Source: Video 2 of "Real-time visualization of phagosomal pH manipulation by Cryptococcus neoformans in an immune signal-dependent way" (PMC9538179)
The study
The authors label yeast cells with a pH-sensitive dye, add them to human THP-1 macrophages (monocytic cells differentiated with PMA) and follow uptake and phagosomal pH live. They compare Cryptococcus neoformans with other yeasts, and unpolarized with cytokine-polarized macrophages.

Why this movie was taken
It is a representative example of C. neoformans (KN99α) with THP-1 cells. The fungi express cytoplasmic mCherry (red), were opsonized with human serum and carry pHrodo Green on their surface (green; non-fluorescent at neutral pH, brighter as pH falls). Grey is transmitted light. Single panel, 40x objective, one image every 3 min; the printed number is time in minutes, 0 to 177. Scale bar 10 µm according to the matching figure legend. The caption does not give the macrophage polarization state; unpolarized (M0) is likely but not certain.

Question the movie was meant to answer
What happens to the pH around the fungal cells when they meet a macrophage, and how does it change over time?

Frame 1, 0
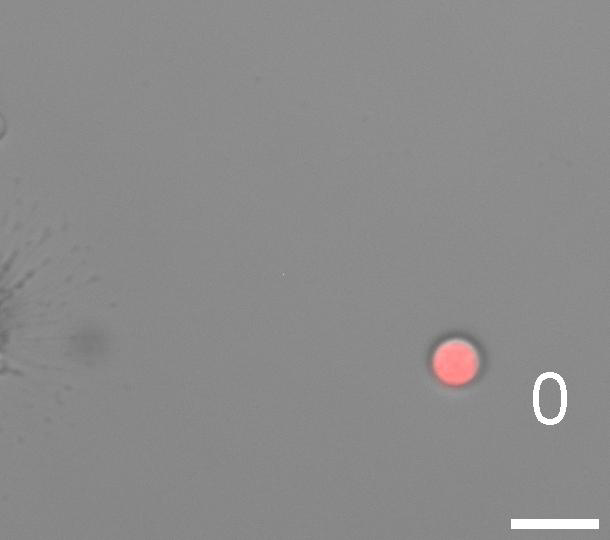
A macrophage and its would-be prey, the encapsulated yeast *Cryptococcus neoformans*, are still far apart here. The single yeast, round, unbudded and about 5 µm across, fills its cytoplasm with mCherry, so its membrane is intact. Its pHrodo coat gives no visible signal, as expected in near-neutral medium, and this sets the baseline for the experiment. The THP-1 macrophage probably lies mostly outside the field: only fine radial processes enter at one side, likely filopodia or retraction fibres gripping the substrate, and their tips end more than 30 µm from the yeast.

Serum opsonization probably coats the fungus with complement fragments, perhaps with some antibody, which macrophage receptors can bind despite the antiphagocytic capsule. Binding normally drives actin to push membrane around the particle and seal it in a phagosome. That compartment then fuses with endosomes and lysosomes, while the V-ATPase pumps protons into it. Because the dye sits on the fungal surface, it reports the pH of the fluid touching the yeast, whereas mCherry marks the yeast whatever its surroundings. The movie can therefore ask whether contact and uptake lead to acidification, how quickly, and whether it lasts, since in other work *C. neoformans* has been reported to perturb phagosome maturation.

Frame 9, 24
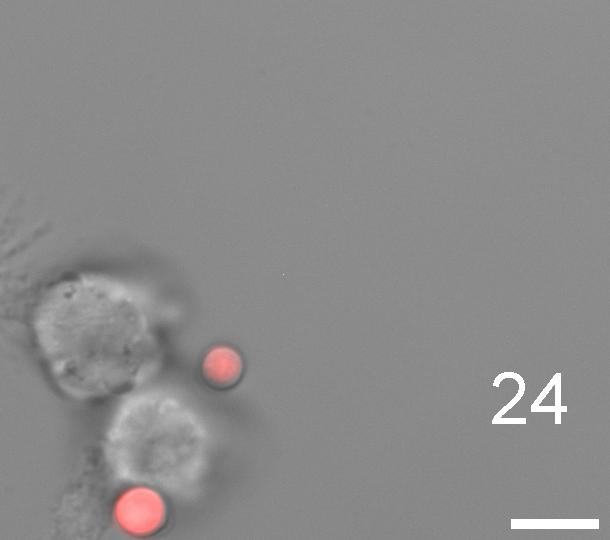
The macrophages meet the fungus during this interval, but nothing has acidified yet. *Cryptococcus* cannot swim, so fluid currents probably bring the prey: several yeasts, including a group of three, drift toward and past the macrophages, the group at about 6 µm/min and single yeasts at up to 7–9 µm/min. Fibres on the substrate stay put, so this is not stage drift.

Two rounded, ruffling THP-1 cells crawl in from the fibre-bearing side and below, at roughly 1–2 µm/min. This may be chemotaxis, perhaps toward serum-derived C5a, but random migration would look the same.

Two yeasts then depart from the drift. The smaller one nearly stops a few µm from both macrophages, although the trio had been swept on. The larger one abuts the lower macrophage and, in the last three minutes, moves with it against the earlier drift. That suggests receptor tethering, though slower local flow could contribute. Both keep their mCherry and show no pHrodo signal, so neither is in an acidified phagosome. Contact alone has not lowered the pH.

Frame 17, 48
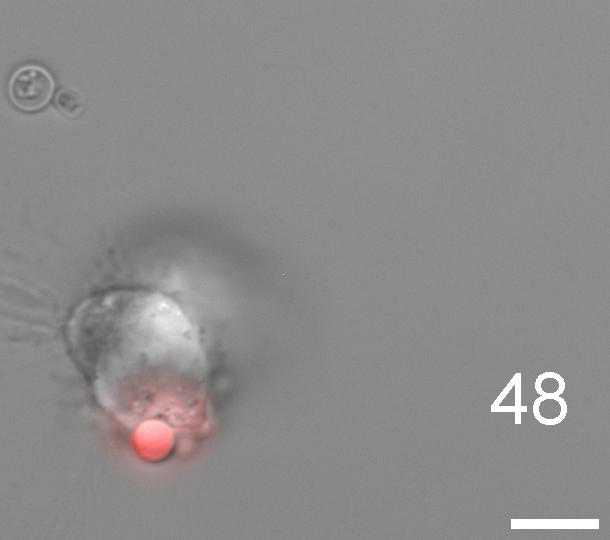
The macrophages now hold two yeasts, but neither yeast has acidified. The larger yeast was carried onto its macrophage by clock 27, then probably lifted out of focus with it. Its blurred mCherry stays with the cell pair as the macrophages crawl over each other, supporting receptor tethering. Whether it is already engulfed cannot be resolved.

The smaller yeast was not yet captured at clock 24, as I had implied: it kept drifting, covering about 10 µm between 33 and 36. Meanwhile the neighbouring macrophage spread and put out thin protrusions, probably actin-driven. The yeast reached its edge by about 39 and has since stayed at the moving margin, implying adhesion, with no phagocytic cup clearly visible.

With mCherry retained and no pHrodo signal, the yeasts may still be outside, in unsealed cups or in young, near-neutral phagosomes. A passing budded yeast lacks visible mCherry, so it may be dead or non-expressing; it passes uncaptured.

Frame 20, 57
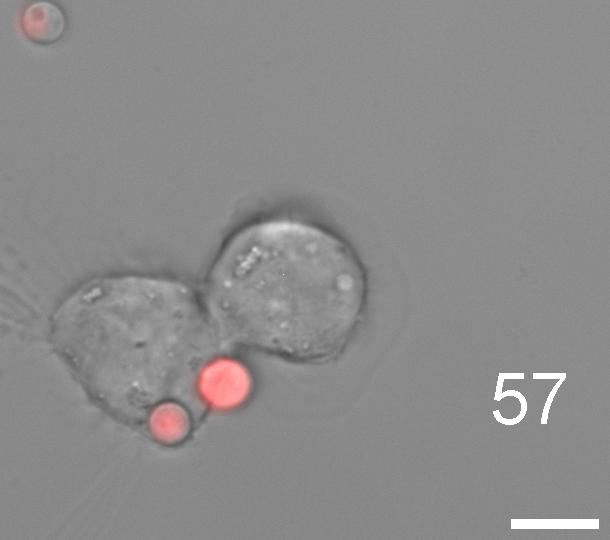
The left-hand macrophage is now closing around the smaller yeast. Between 48 and 57 its margin advances from behind the yeast to beyond it, so by 57 the cell outline runs around the yeast's outer side. This fits an actin-driven phagocytic cup or fresh uptake, though one focal plane cannot show whether the membrane has sealed.

The larger yeast descends into focus at the junction of the two macrophages, touching both at 54. The second macrophage, probably the one that had been carrying it, moves aside and leaves it against the left-hand cell. This looks like a handover of surface-bound prey, although the cells overlapped at 48 and their identities are not certain. At 57 much of the yeast still bulges outside the cell outline, so it looks bound or partly enclosed rather than fully engulfed. The second macrophage, raised and rounded at 51, settles by 57 and extends a thin skirt, probably a lamellipodium.

Neither yeast shows pHrodo signal, as expected if a new phagosome has not yet acidified. The smaller yeast's mCherry is back at its free-floating level by 57; it looked brighter at 48–51 only because its neighbour's out-of-focus glow overlapped it, so nothing suggests killing. Another yeast drifts past at about 8–9 µm/min, uncaptured.

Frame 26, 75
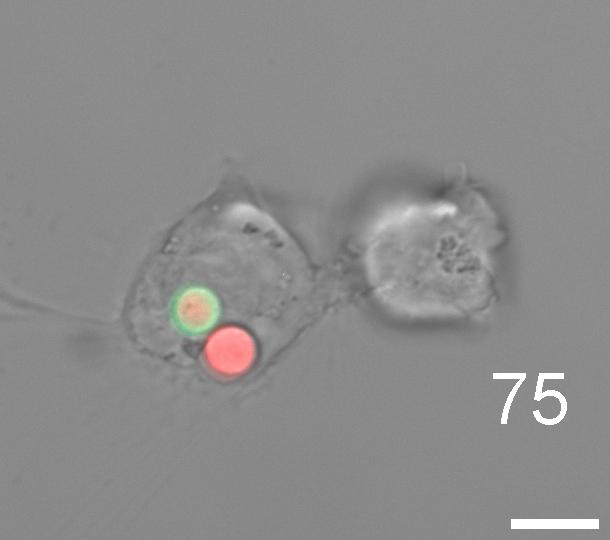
The left-hand macrophage has evidently sealed and is acidifying the phagosome around the smaller yeast. The yeast shifts from the margin toward the cell interior, perhaps by dynein-driven transport along microtubules. No pHrodo is clear at 66; a faint rim appears at 69 and brightens steeply through 75. Acidification thus becomes visible about 12 minutes after the cell outline surrounded the yeast, and roughly 30 after contact. Proton pumping by V-ATPase, delivered by fusing endosomes and lysosomes, is the likely cause. The signal is still rising and uncalibrated, so it gives no pH value.

The same macrophage extends ruffles past the larger yeast, and by 72–75 its outline encloses it. That yeast stays dark, either unsealed or in a newer phagosome, so acidification is local to each compartment. Free yeasts drifting by also stay dark.

The smaller yeast's mCherry falls only about a tenth below its free-floating level by 69 and its outline stays sharp, so its cytoplasm appears intact when acidification begins. A loss this small could come from the overlying cell, a slight focus shift or bleaching. The second macrophage rounds up and moves off, trailing a membrane connection.

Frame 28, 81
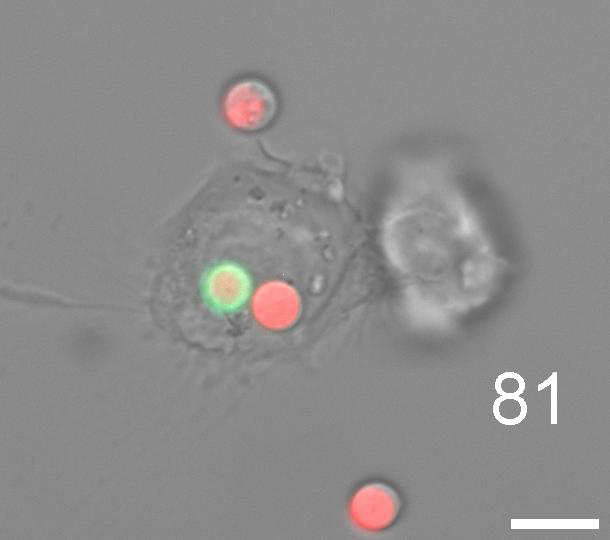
The macrophage is still lowering the pH around the smaller yeast, whose pHrodo rim brightens and thickens from 75 to 81. Proton pumping is therefore probably still outpacing leak, and no plateau is visible yet.

The larger yeast has now probably been fully taken in. The macrophage carries it some 7 µm, about 3 µm relative to its neighbour, so it sits well inside the margin. Its dark refractive edge weakens at 81, as cytoplasm around it would cause, but the cell's own outline also softens, so a focus shift could do the same. It shows at most a trace of pHrodo at 81, 6–9 minutes after enclosure, whereas the first became visible after about 12, so nothing here suggests blocked maturation.

The macrophage also shifts toward its neighbour, which turns back and presses close. It ruffles, and bright vesicles, possibly macropinosomes, appear inside. A thin protrusion points toward a passing yeast without clear contact. Both free yeasts stay dark; their off-centre mCherry probably reflects movement between exposures.

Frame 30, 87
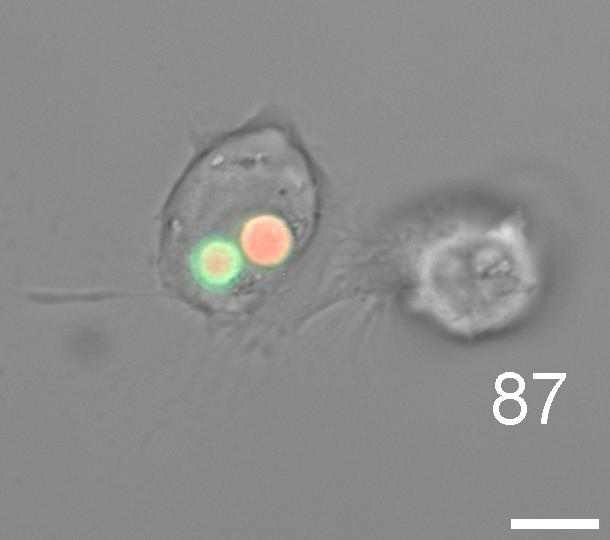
The macrophage is now clearly acidifying a second phagosome: pHrodo around the larger yeast, at most a trace at 81, forms a faint but definite rim at 84 and strengthens by 87. The rim also lies on the side away from the smaller yeast, so it is not just that neighbour's glow. Its clear onset, 9–12 minutes after apparent enclosure, roughly matches the first uptake. This supports a sealed compartment receiving proton pumps and argues against an early block in acidification here. The larger yeast keeps its strong mCherry, so its cytoplasm appears intact as the pH falls.

Around the smaller yeast, pHrodo rises much more slowly, perhaps because pumping and leak are approaching balance or the dye response is flattening. The unequal rims suggest the two phagosomes remain separate.

The macrophage narrows from about 25 to 18 µm, probably by actomyosin contraction and loss of adhesion, carrying both yeasts with it. Its neighbour backs away and rounds up, leaving a thin trailing sheet and fibres. The free yeasts drift out uncaptured, without pHrodo signal while visible.

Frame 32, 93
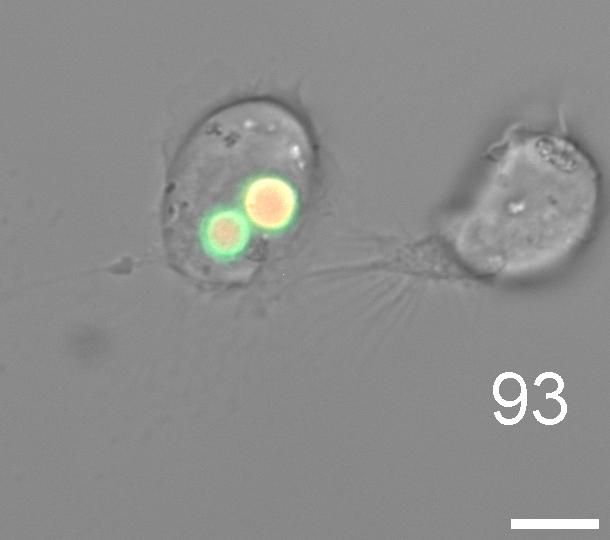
The macrophage is rapidly acidifying the second phagosome: pHrodo around the larger yeast rises from a thin, faint rim at 87 to a bright, complete ring by 93. Nine minutes after clear onset, its steep rise resembles the first yeast's, as expected if V-ATPase activity builds up as endosomes and lysosomes fuse. The smaller yeast's signal still creeps up, far more slowly than at first, as if pumping and leak were nearing balance; this does not give its pH, because dye load may differ between yeasts. Their rims now look more alike, so unequal brightness is weaker evidence for separate phagosomes, but nothing shows fusion. The larger yeast keeps its mCherry, so acidification has not visibly broken it open.

The macrophage becomes smoother and shifts, carrying both yeasts 3–4 µm; its side process shortens into a bead, probably membrane being retracted. The neighbour pushes out a ruffle at 90 and its body advances about 10 µm by 93, while its rear narrows into an adherent tail with a fan of retraction fibres.

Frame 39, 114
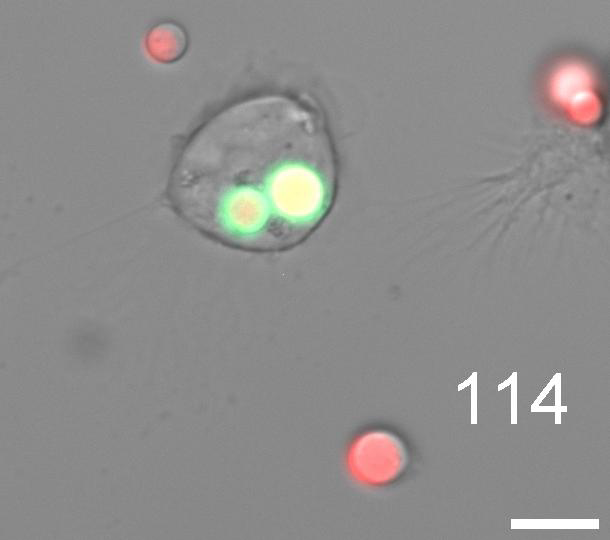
The macrophage keeps both captured yeasts in acidic phagosomes. pHrodo around the larger yeast climbs further until about 108–111, then changes little through 114, some 30 minutes after onset, as expected if proton pumping comes to balance leak. Its signal is clipped over much of the face by then, so a further fall in pH could be hidden. The smaller yeast's signal also keeps creeping up and ends brighter than at 93, so its compartment too approached its steady level slowly after the first steep rise. Its blur from 105 to 111 is a focus change; its ring is sharp again by 114, with no sign of lasting neutralization. Signal now covers the larger yeast's whole face, probably from dye above and below focus, so its mCherry is harder to judge.

The neighbour gains new prey. A joined pair, probably mother and bud, drifts in at 96–99 and lingers beside it, the small partner against its body by 108. As that macrophage leaves the field by 114, the pair shifts about 8 µm the same way, suggesting tethering. Neither partner shows pHrodo, nor do two other free yeasts, so adhesion without a sealed compartment still leaves them near neutral.

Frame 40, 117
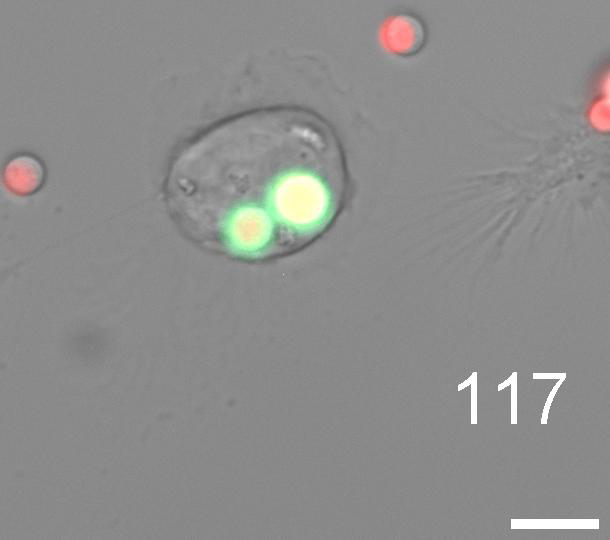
The macrophage holds both phagosomes acidic while it reshapes around them. pHrodo on the two yeasts is essentially unchanged, which extends the plateau and shows no leak or neutralization, although a saturated signal could still hide further acidification. The macrophage body settles into a smoother oval, and a thin, wavy-edged skirt becomes clearer along its upper side, probably an actin-driven lamellipodium. The smaller yeast shifts about 2 µm, with its halo now reaching the lower cortex. Because it remains inside the cell outline with its signal intact, this looks like movement with the cytoplasm, not expulsion.

The neighbour's joined yeasts move another 2 µm toward the side where that macrophage left, while its retraction fibres stay anchored. That supports tethering, since single yeasts cross the field much faster; the large one has left, and their exact paths are uncertain across a 3-minute gap. The pair and the free yeasts still show no pHrodo, so acidification remains confined to the two internalized yeasts.

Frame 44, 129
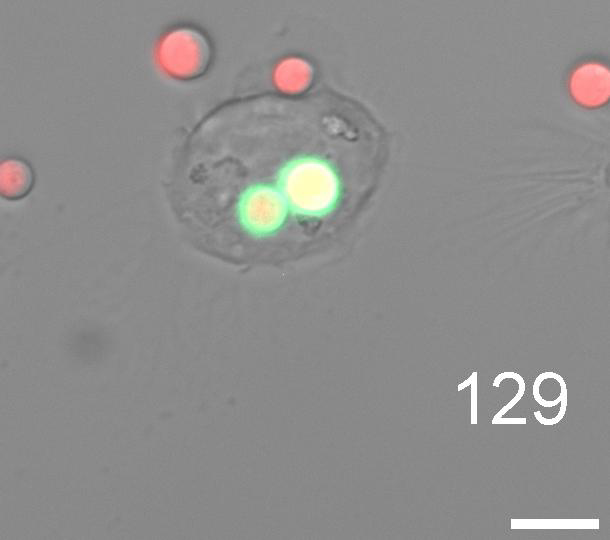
The macrophage, still holding two acidic phagosomes, now captures what looks like a third yeast. A free yeast probably drifts about 12 µm to its upper lamellipodium between 117 and 120, slows to under 1 µm/min and stays there. Meanwhile a larger yeast passes close by, covering about 20 µm between 126 and 129, so flow has not stopped and adhesion is the likelier brake, perhaps through complement receptors. At 126 thin ruffles flank the small yeast; by 129 it abuts the cell body. No closed cup is visible and its pHrodo stays dark, as expected only 9 minutes after arrival, since the first phagosome took about 30 from contact.

The macrophage also flattens, widening from about 20 to 24 µm, probably through actin-driven spreading. The acidic yeasts move about 2 µm inward with undiminished pHrodo, extending the plateau.

The neighbour draws its tail out of view, leaving straight retraction fibres. Its joined yeasts can no longer be followed, so their fate is unknown.

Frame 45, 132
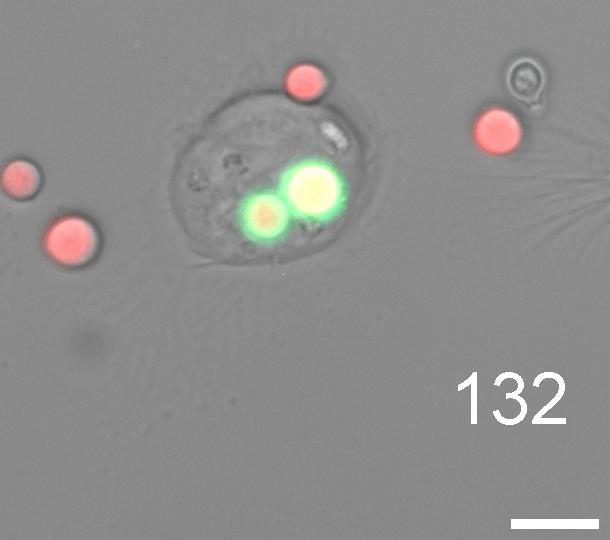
The macrophage keeps both phagosomes acidic while still holding the third yeast outside its cell body. pHrodo on the two internalized yeasts is essentially unchanged, extending the plateau. The third yeast slides nearly 2 µm along the cortex, against the leftward drift of free yeasts, which supports tethering to a moving membrane over simple stalling in slow flow. It bulges from the margin with no visible cup and no pHrodo 12 minutes after arrival, so it is probably bound but not sealed in.

The macrophage draws its right margin in about 2 µm, leaving a thin skirt, as expected if actomyosin contraction partly reverses the recent spreading.

A free yeast far to the left also barely moves, so slowing alone does not prove capture by a macrophage. Others probably travel 12–25 µm in these 3 minutes. A budded yeast without mCherry appears, perhaps dead or non-expressing. None of the free yeasts shows pHrodo signal.

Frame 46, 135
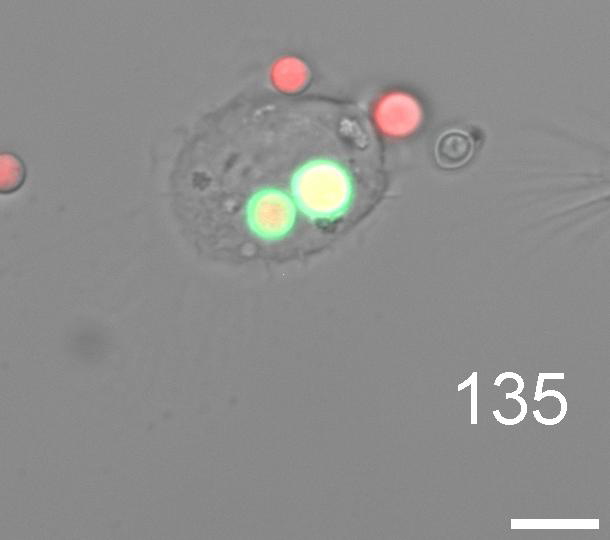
The macrophage gains a probable fourth target while its two phagosomes stay acidic. A large free yeast apparently drifts about 11 µm and comes to rest against the upper right margin, where a small ruffle-like fold sits beside it. The margin itself advances 2–3 µm, so drift does most of the work and actin-driven spreading closes the rest. One frame of contact cannot distinguish receptor binding from a passing touch, and no cup is visible. The mCherry-negative budded yeast travels about as far without contact.

The third yeast moves about 2 µm back with the drift and now sits slightly off the cell body, probably over the thin skirt. This weakens my case for firm tethering to the cortex, although it still moves far less than the arrivals. Fifteen minutes after arrival it remains without pHrodo.

The macrophage looks flatter, with short spikes, probably filopodia or retraction fibres, along its lower and right edges. Both internalized yeasts shift about 1 µm with it, and their undiminished pHrodo signal extends the plateau.

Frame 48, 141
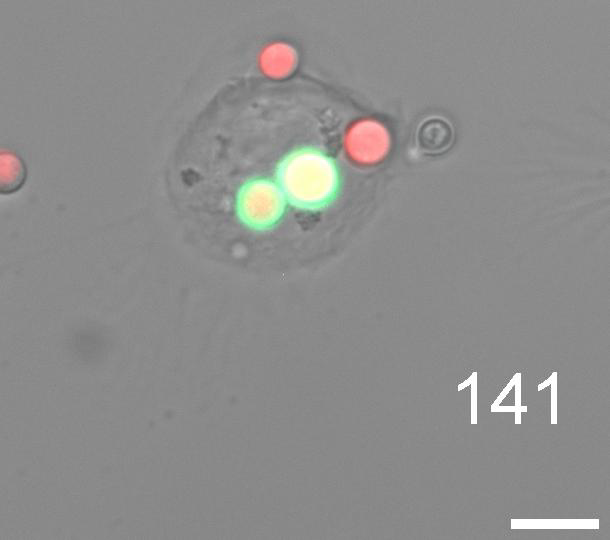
The macrophage now holds the fourth yeast, which favours receptor binding over the passing touch considered last time. This large yeast moves about 4 µm from the margin over the cell body by 138, while the mCherry-negative budded yeast nearby moves the opposite way, so flow alone does not explain its path. At 138 it is blurred, probably riding above the focal plane. By 141 it is sharp, with a thin cell edge and a dark ruffle at its outer side, which would fit the start of an actin-driven cup. It could equally lie on top of the cell or its skirt, so uptake is not shown. It has no pHrodo at 6 minutes, which by itself cannot tell a bound yeast from one in a new, unacidified phagosome.

The third yeast travels about 2 µm with the macrophage, whose advancing upper margin meets it again. This restores some support for tethering, but about 21 minutes after arrival it remains outside and dark. The budded yeast tumbles back and forth, apparently unattached. Both older phagosomes stay acidic, their pHrodo unchanged.

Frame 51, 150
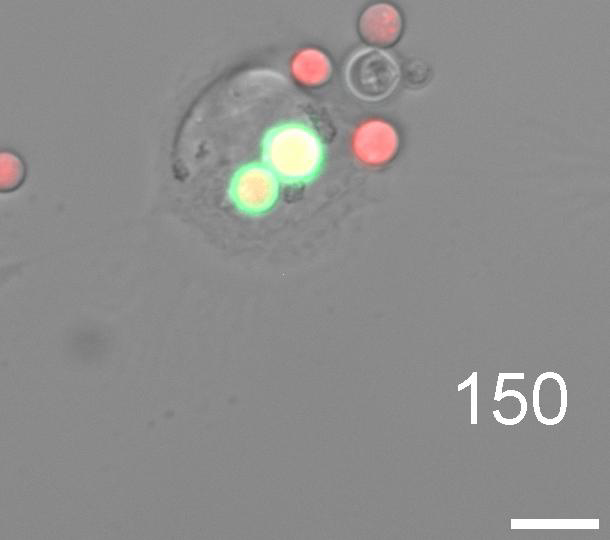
The macrophage keeps its two phagosomes acidic and holds the fourth yeast without visibly completing its uptake. That yeast stays within about 1 µm while the acidic phagosomes, probably carried with the cytoplasm, move 2–3 µm away, leaving it over the thin right-hand skirt. It has no clear cup and no pHrodo 15 minutes after contact, so it is probably bound but unsealed.

The macrophage thickens into a smooth refractive dome at upper left while its lower side flattens, probably through actomyosin contraction and spreading. The third yeast slides nearly 4 µm rightward along the changing margin, against the usual drift. This supports tethering, yet it remains dark after 30 minutes.

The small mCherry-negative budded yeast is swept away. A larger one arrives with a dim mCherry companion, then slows near the bound yeasts without clear attachment. The internalized yeasts' pHrodo is unchanged 66 and 81 minutes after onset, showing no lasting neutralization, though saturation could hide smaller pH changes.

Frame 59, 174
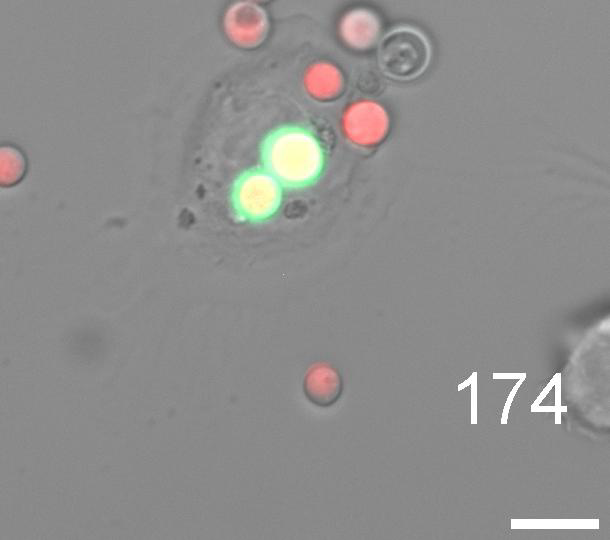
The macrophage still keeps both phagosomes acidic, 90 and 105 minutes after onset, so neither yeast has visibly neutralized its compartment. pHrodo over the smaller yeast steps up modestly at 168 and stays higher through 174. Because the step takes only 3 minutes and comes with a change in that yeast's blur, a shift in focus or position is at least as likely as further acidification.

Between 153 and 159 the macrophage's domed side collapses into a thin, spread sheet, probably as cortical tension relaxes and actin-driven spreading resumes. The third and fourth yeasts are then drawn from about 11 to 7 µm apart, as expected for prey tethered to moving membrane. A thin fold now borders the fourth yeast's lower edge, possibly an early cup. Both remain dark, 54 and 39 minutes after contact, longer than the first uptake needed; the delay is probably in engulfment, since no sealing is visible.

The budded yeast swings its bud in between these two and stays, which now suggests attachment. Another yeast lingers at the upper margin while free yeasts sweep past without pHrodo. A rounded macrophage, possibly the former neighbour, enters at the right by 171.

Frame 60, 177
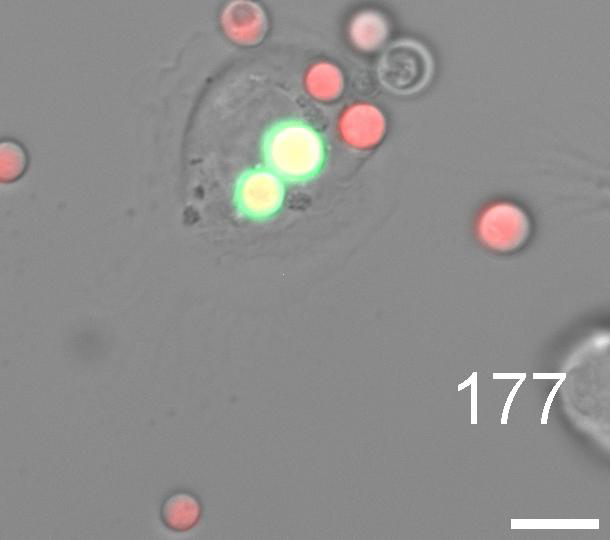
The macrophage ends the movie with both internalized yeasts still in acidic compartments. Their pHrodo is essentially unchanged 108 and 93 minutes after onset, and the smaller yeast's recent gain persists without clearly growing. Here, uptake leads to acidification within minutes, then a long plateau, with no sign of neutralization or expulsion, although saturation could mask modest pH changes.

The third and fourth yeasts barely move, while a free yeast probably drifts about 20 µm, so tethering remains likely. Both are still dark 57 and 42 minutes after contact. The fold beneath the fourth now looks more like a straight cell margin than a wrapping edge, which weakens my early-cup suggestion. The budded yeast's body shifts about 1.5 µm, but its bud stays between them.

The macrophage's left margin becomes more sharply defined, with a thin, wavy skirt beyond it, probably renewed lamellipodial ruffling. A large yeast newly in view is also dark, consistent with acidity confined to sealed phagosomes.

